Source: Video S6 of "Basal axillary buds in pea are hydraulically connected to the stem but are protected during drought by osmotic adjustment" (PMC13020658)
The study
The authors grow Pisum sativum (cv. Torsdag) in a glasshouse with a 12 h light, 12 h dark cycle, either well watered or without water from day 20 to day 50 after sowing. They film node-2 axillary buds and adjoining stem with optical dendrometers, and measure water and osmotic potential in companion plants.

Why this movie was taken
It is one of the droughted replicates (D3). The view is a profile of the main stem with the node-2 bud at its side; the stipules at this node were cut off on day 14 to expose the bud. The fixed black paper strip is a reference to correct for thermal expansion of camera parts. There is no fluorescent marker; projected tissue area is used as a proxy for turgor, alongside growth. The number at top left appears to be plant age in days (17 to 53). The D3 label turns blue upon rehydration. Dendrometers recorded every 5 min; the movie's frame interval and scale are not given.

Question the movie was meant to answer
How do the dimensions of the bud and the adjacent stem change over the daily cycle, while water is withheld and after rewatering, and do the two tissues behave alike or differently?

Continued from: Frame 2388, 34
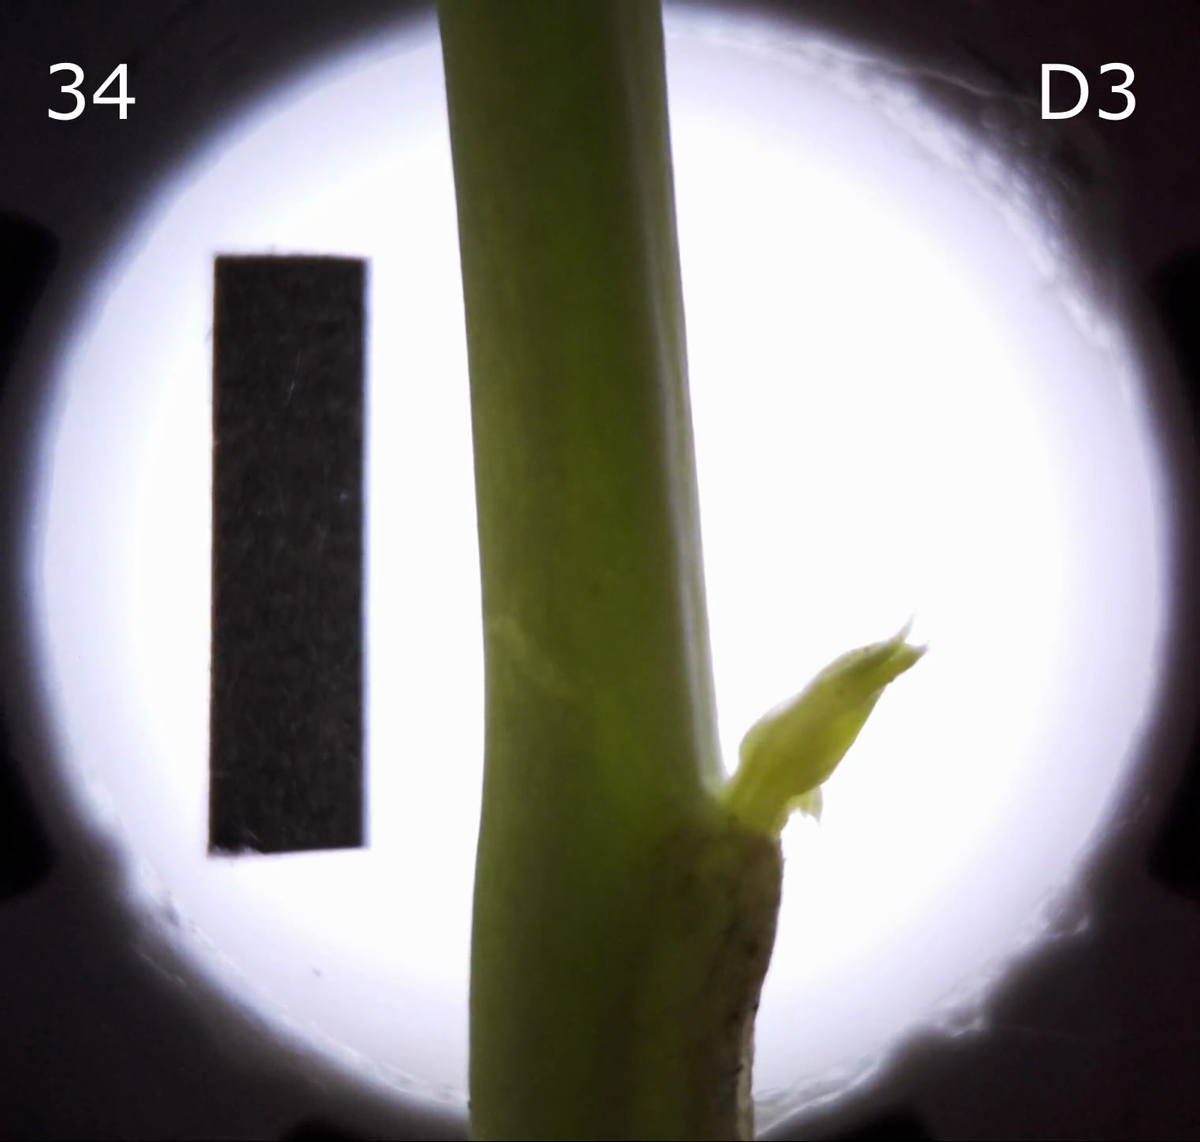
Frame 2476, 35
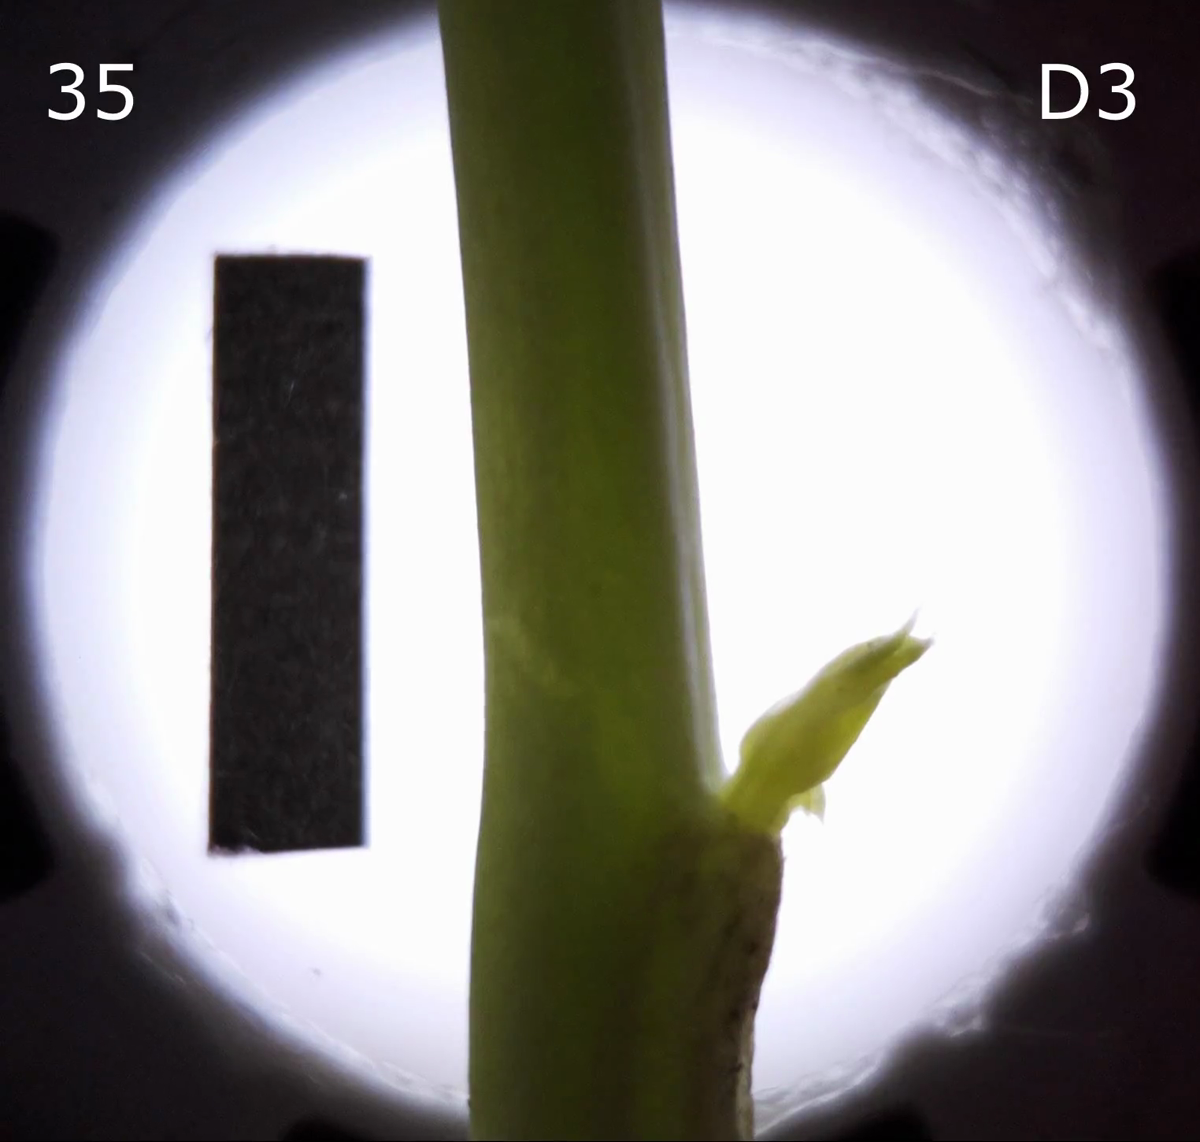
The bud starts to grow, even without watering, while the stem beside it only refills. Between days 34 and 35 the bud's leaf tips reach outward and upward by about 2.7% of its length, and its profile enlarges by nearly 5%. Its base stays in place, and the small basal leaf also shifts outward. The stem, by contrast, narrows by about 1% in the day and is back to its earlier width by the end, with no gain.

The bud first shrinks slightly with the stem through midday, then enlarges from late in the day into the night, as tension eases. The gain exceeds its usual overnight recovery, so cell expansion is more likely than refilling alone; retention through later days would settle it. Growth requires enough turgor to stretch the young walls, possibly helped by solute accumulation, which outlines cannot measure. After more than two weeks of arrest, the hold of apical dominance may be easing, but the shoot apex is out of view. The two organs now differ in growth while still sharing the daily tension, so hydraulic isolation is not needed to explain it.

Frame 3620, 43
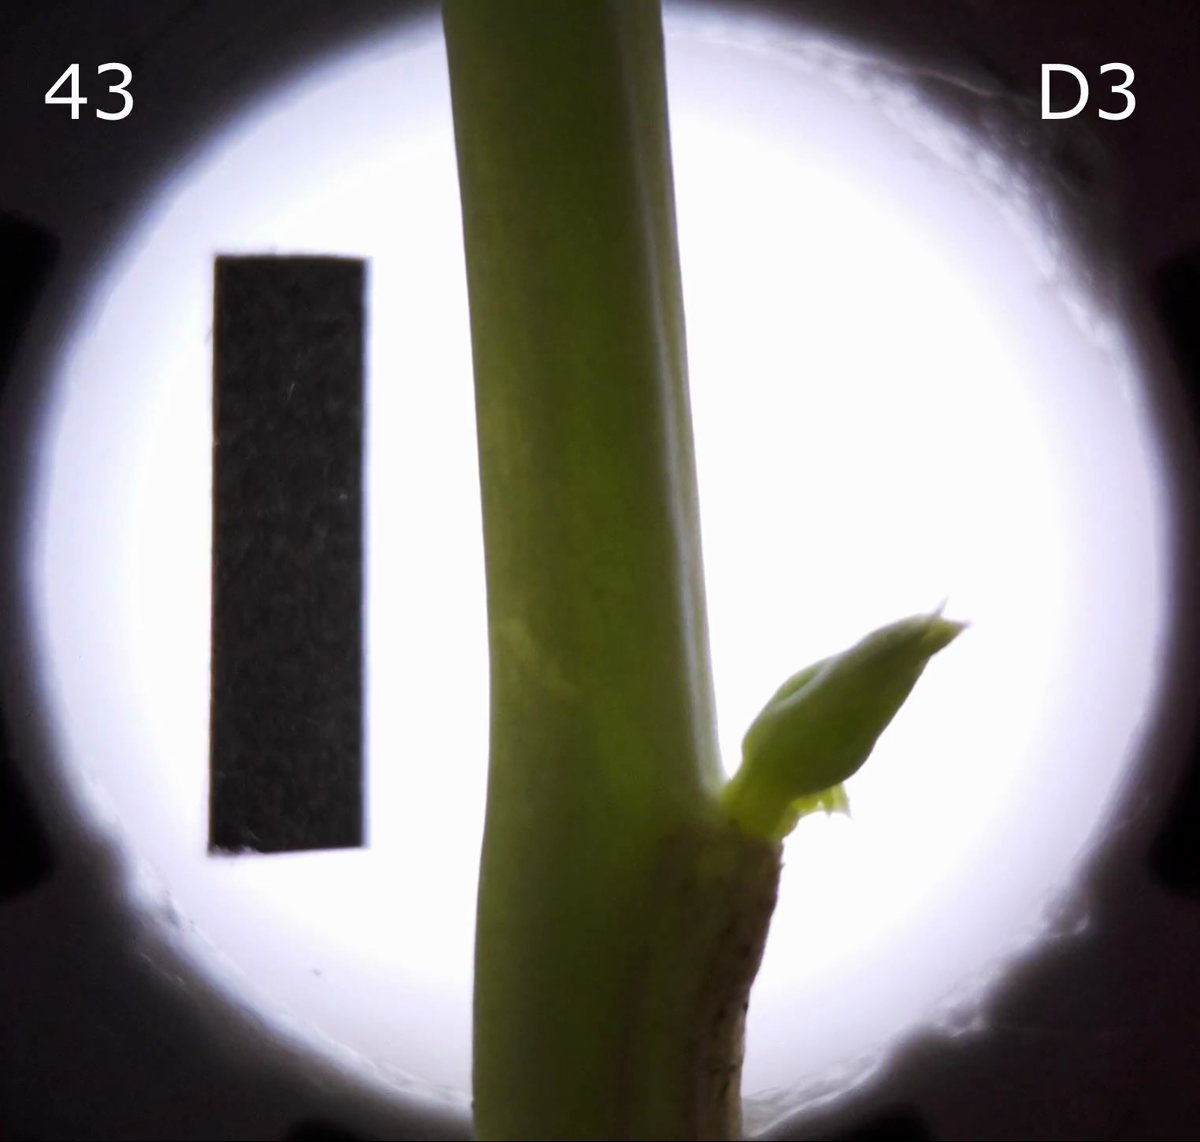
The bud completes a burst of growth while the droughted stem is still nearly full, and only afterwards does the stem lose much water. Between days 35 and 43 the bud becomes about 17% longer and a quarter fatter, and its basal leaf extends. Most of this comes by day 40, fastest from midday on day 37 into day 38; it then stops, and by day 43 the bud is very slightly smaller than at its peak on day 41. Over the same days the stem's night-time width falls by less than 1% up to day 40 and about 2% by day 43.

Bud gains come mainly from afternoon into the night and pause or reverse in the morning, as expected if falling tension lets turgor stretch its young walls. Easing apical dominance could have triggered the burst, but the apex is out of view. The bud's darker, less translucent leaves suggest thicker, more chlorophyll-rich tissue.

Daily swings deepen as the soil dries: by days 41-43 the stem narrows by about 3% each day and largely refills, and the bud shrinks by about 2% in phase. The organs therefore differ in growth but share xylem tension, and rising daytime tension probably helped to end the burst.

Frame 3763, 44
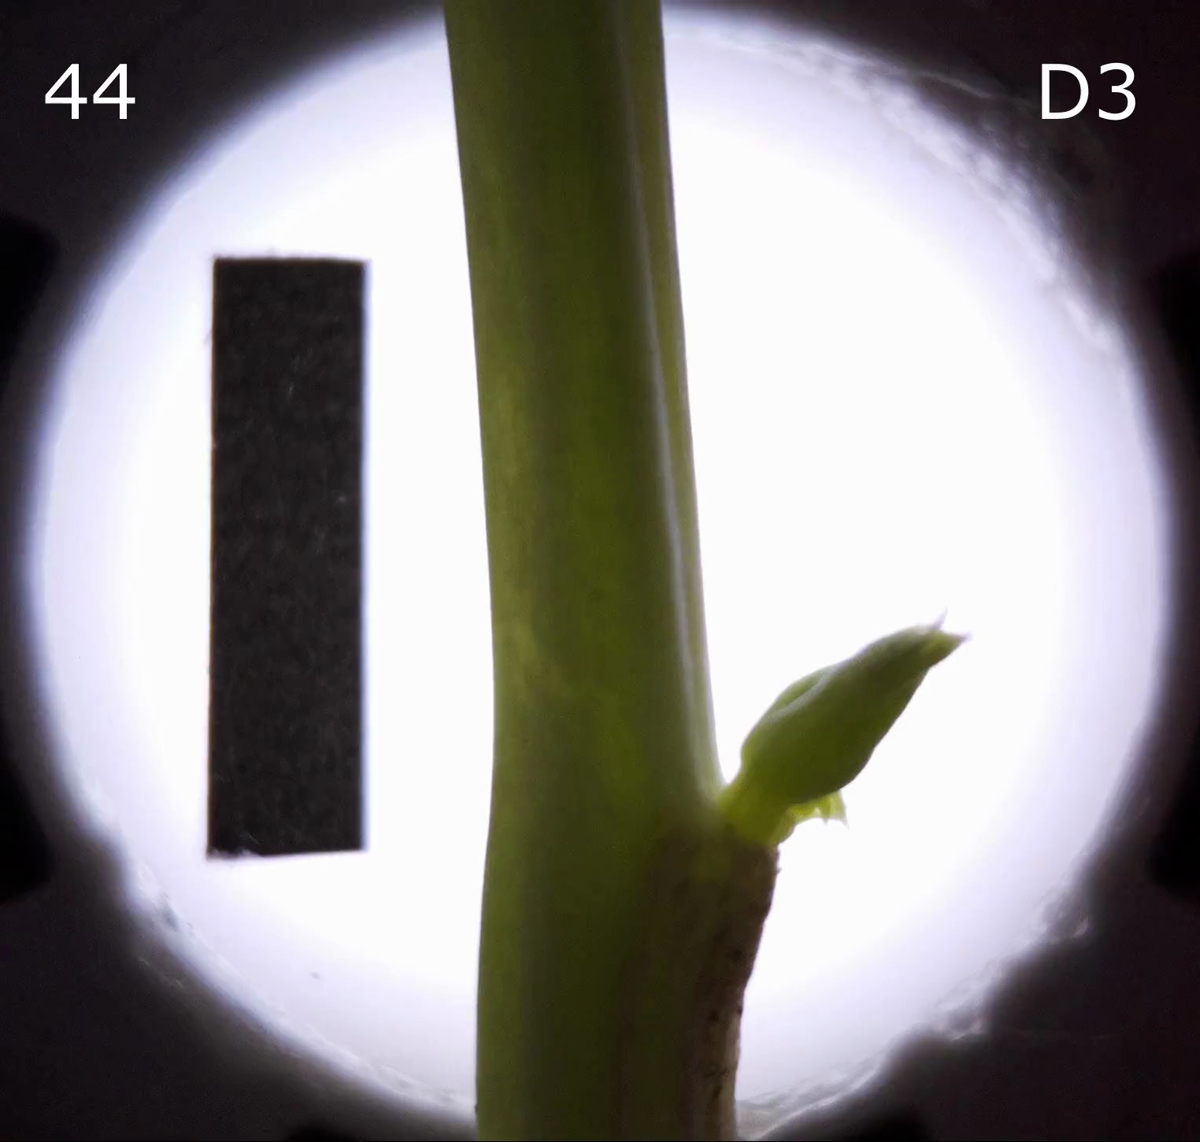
The stem goes through another deep daily loss and refill, now with a growing remainder that is not restored, and the bud follows it. After the first view on day 43 the stem narrows by about 3-4% through the presumably lit half-day, mostly from the edge opposite the bud, refills overnight to within about 1-2% of the previous night, then narrows again as day 44 begins. It ends about 1.5-4% thinner, most below the node, while the reference strip keeps its width. In phase with this the bud's tip sags, lifts and sags again by one to two degrees, and the bud ends about 3% smaller in profile and 1-2% shorter.

Daytime transpiration probably pulls water from living cells faster than dry soil can replace it, and lower night-time tension allows incomplete refilling. The bud's in-phase response suggests that it shares this xylem tension, so its earlier growth did not depend on isolation from the stem. No bud growth shows over this interval, perhaps because turgor is dipping below what its walls need to yield.

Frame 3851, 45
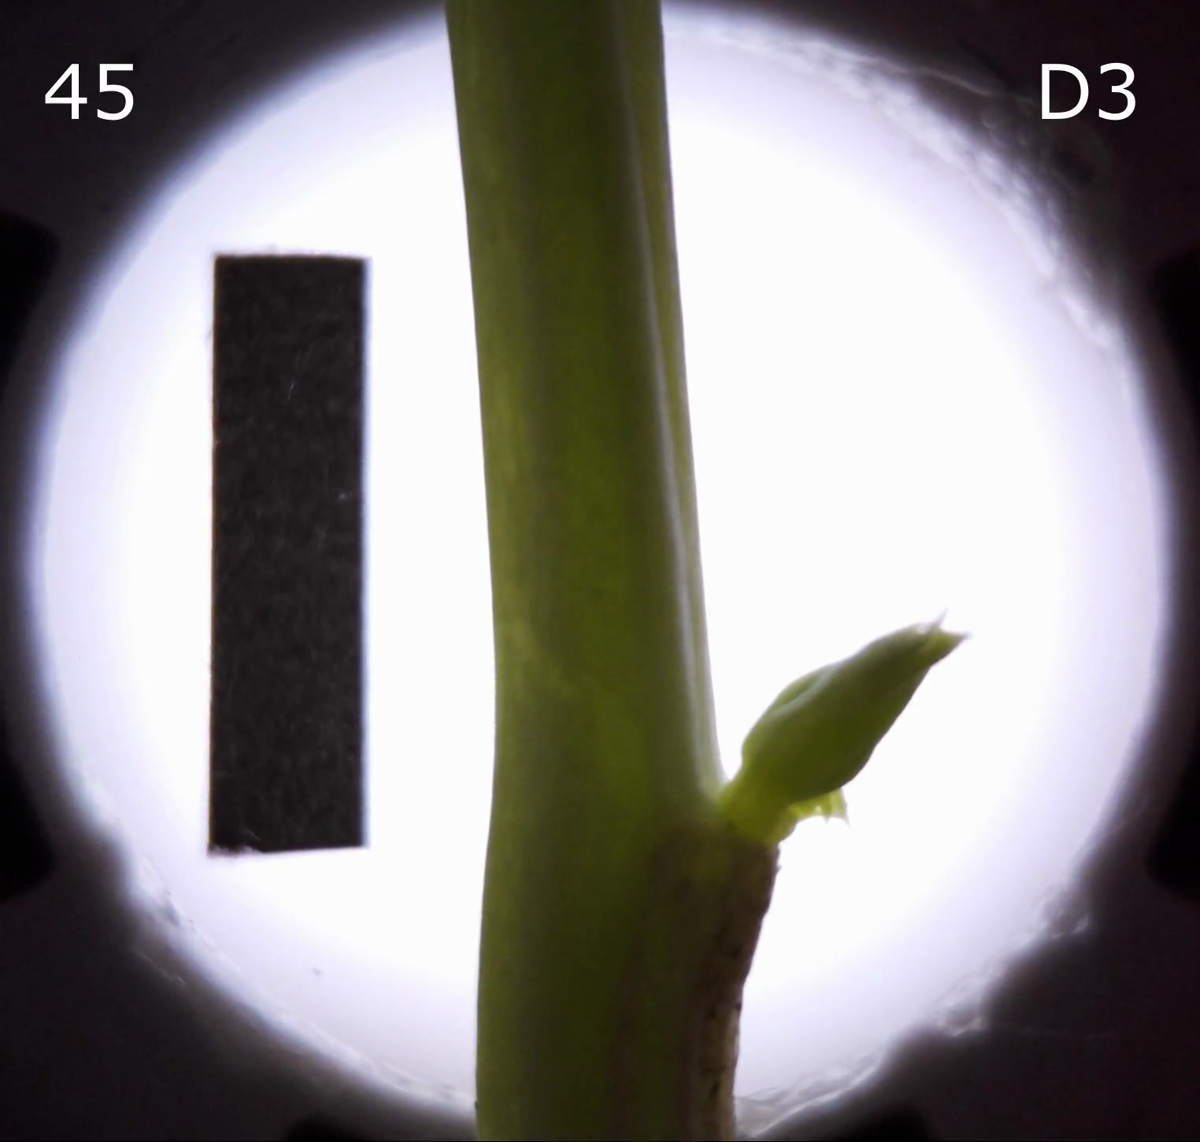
The bud and stem complete the day-44 dip and both begin to refill. During the presumably lit half of day 44 the stem narrows by a further 1.5-2%, and the bud's tip drops by over a degree while its profile shrinks by about 1.5%. As day 45 begins, the bud lifts back to about its starting angle and regains its starting size, and the stem has recovered roughly half or more of the day's further loss, ending about 1% thinner than at the start of the interval. The tip moves several times further than the reference strip, so camera drift explains only a small part.

Turgor supports the bud's soft basal tissue, so tension transmitted from the xylem probably lets it droop, and recharge as transpiration falls lifts it again. The bud is restored sooner than the stem, perhaps because its small volume refills quickly or because accumulated solutes help it reclaim water; outlines cannot distinguish these. The recovered bud is no longer than before, so no net growth is visible. The stem's night-time width continues to fall from one night to the next, which marks a real and deepening deficit rather than a daily swing.

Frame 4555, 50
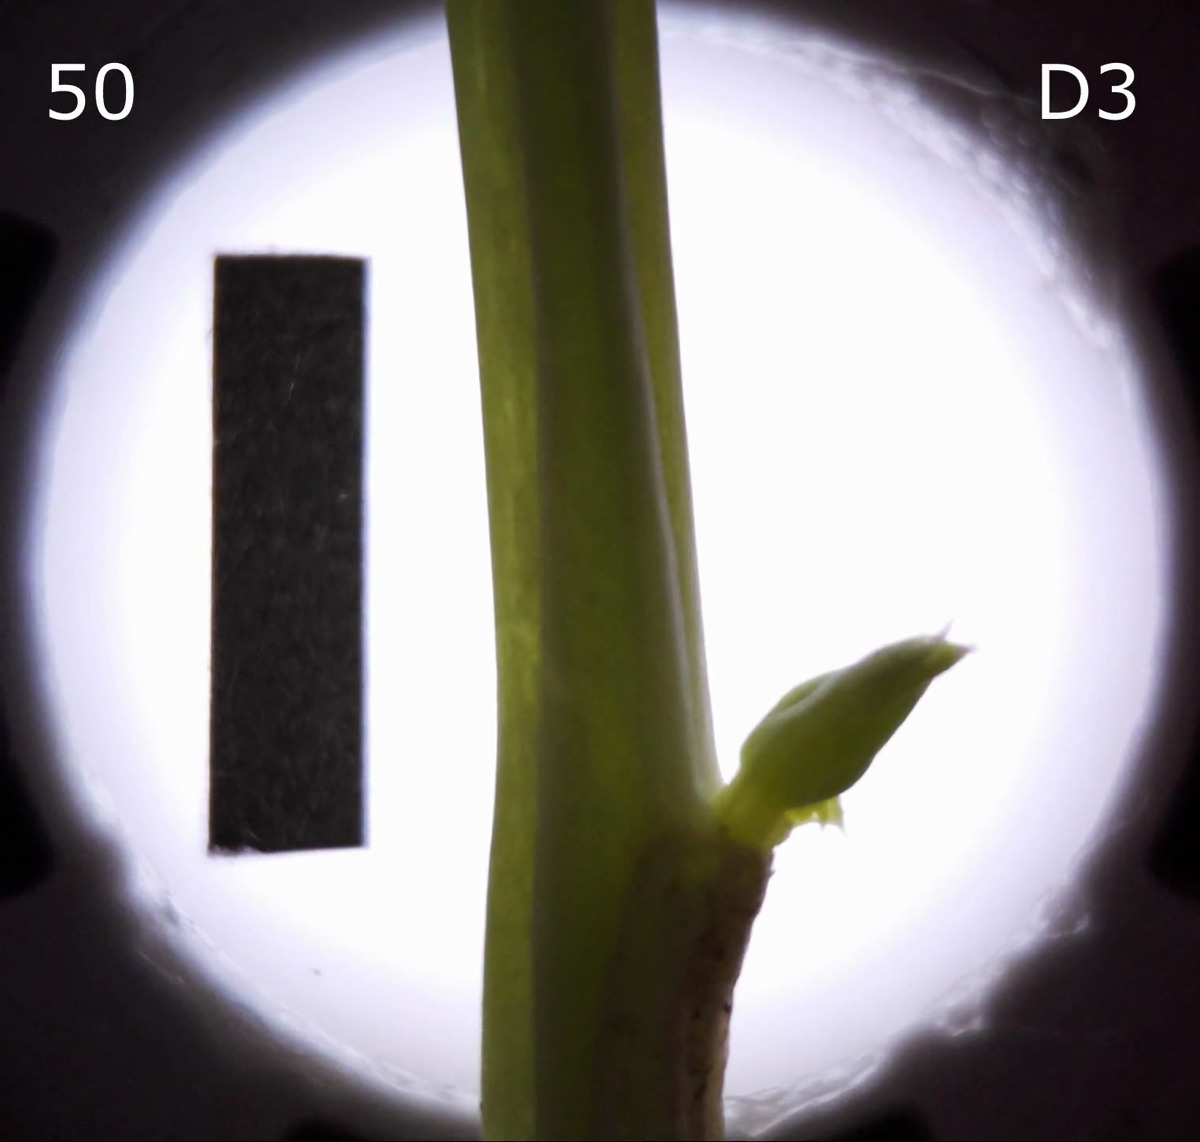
The stem has lost more stored water and its surface now looks furrowed, while the bud has kept its volume. Between days 45 and 50 the stem above the node narrows by about 2.5% and below it by about 5%, and a sharp lengthwise boundary develops on the side away from the bud, standing out clearly by days 49-50. Thin-walled cortex and pith cells are probably losing turgor and sinking between stiffer, vascular-supported ribs, although slight twisting could sharpen that boundary. The trimmed stump narrows too, consistent with local drying of cut tissue.

The bud has the same length and girth but rests about three degrees lower. Its base is probably less turgid, while solute accumulation may help its cells hold water. It has not grown since the burst that ended around day 40-41.

Daily cycles persist but are damped: the stem's daytime narrowing, about 2% on days 45-46, is nearer 1-1.7% on days 47-49, and it partly refills each night; the bud's daily shrinkage becomes smaller still, though its tip still dips by up to a degree. Closing stomata could flatten the daily tension swing while leaving a standing deficit. The label shows no rewatering yet.

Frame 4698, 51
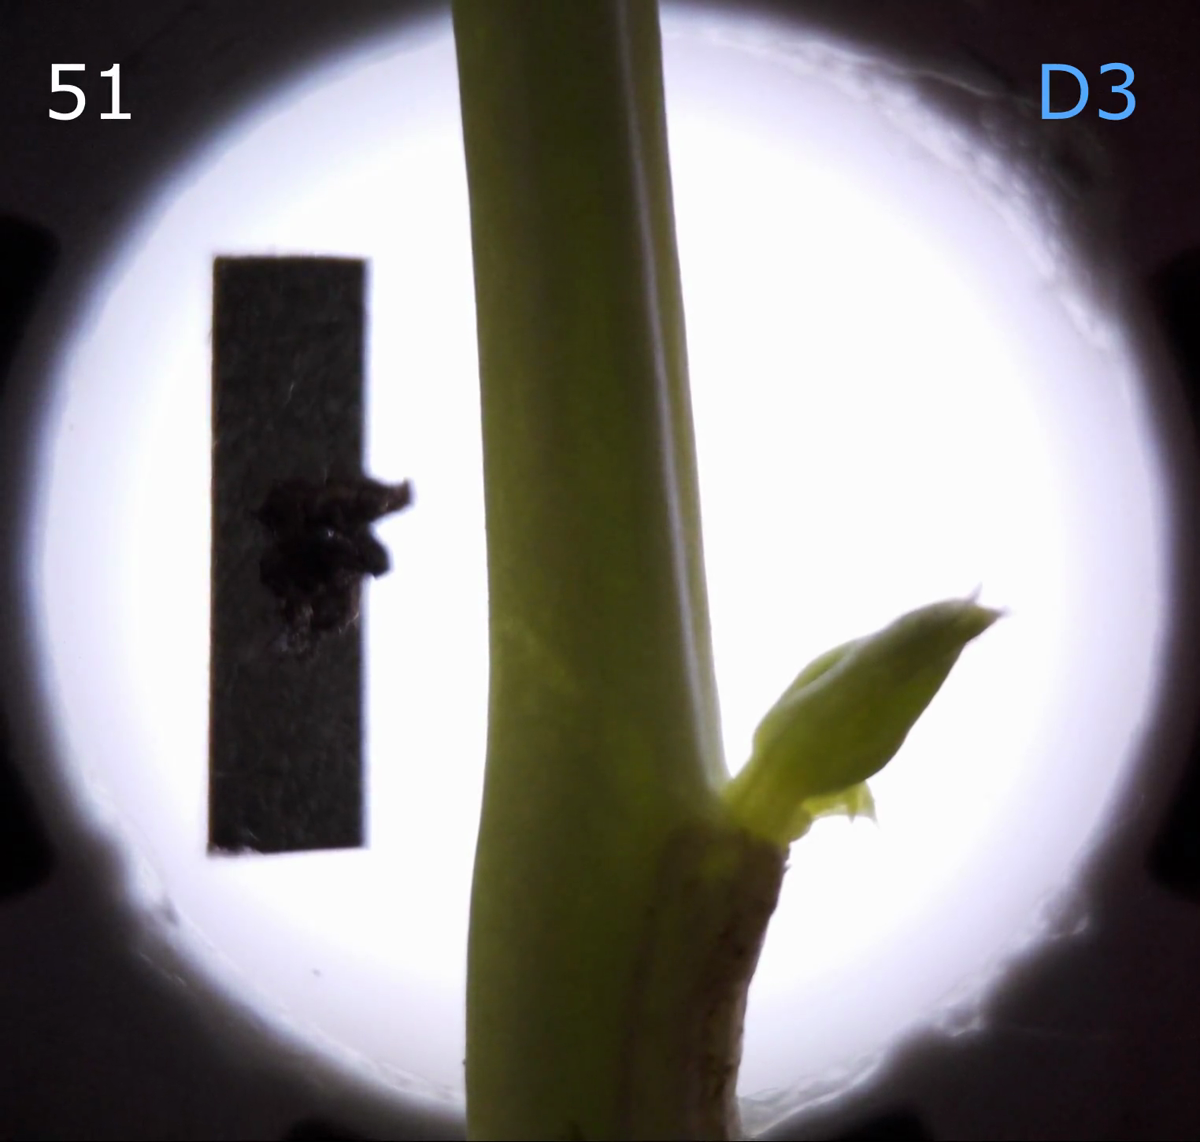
Rewatering, marked by the label change on day 50, rapidly refills the stem's living tissues, and the bud responds at once but keeps going for longer. The lengthwise furrow is still present when the label changes and has vanished about four hours later, as the node swells. Within roughly six hours the upper stem is about 9% wider than before, back to its best pre-drought width. Water entering the roots would relax xylem tension, letting cortex and pith cells regain turgor, which supports the reading of the furrow as turgor loss.

By day 51 the stem is about 7% wider at the node and 12% wider below it. The upper stem, after its early peak, has already narrowed almost to its droughted width; resumed transpiration or slight twisting could explain that.

The bud lifts by about three degrees as the stem swells, then enlarges continuously: by day 51 it is about 12-13% longer and fatter and nearly 30% larger in profile, with its basal stalk and small leaf extending. Its first swelling coincides with the stem's and is probably recharge; the continued gain after the stem has peaked suggests that its young walls are yielding and growth is resuming, possibly drawing water toward accumulated solutes.

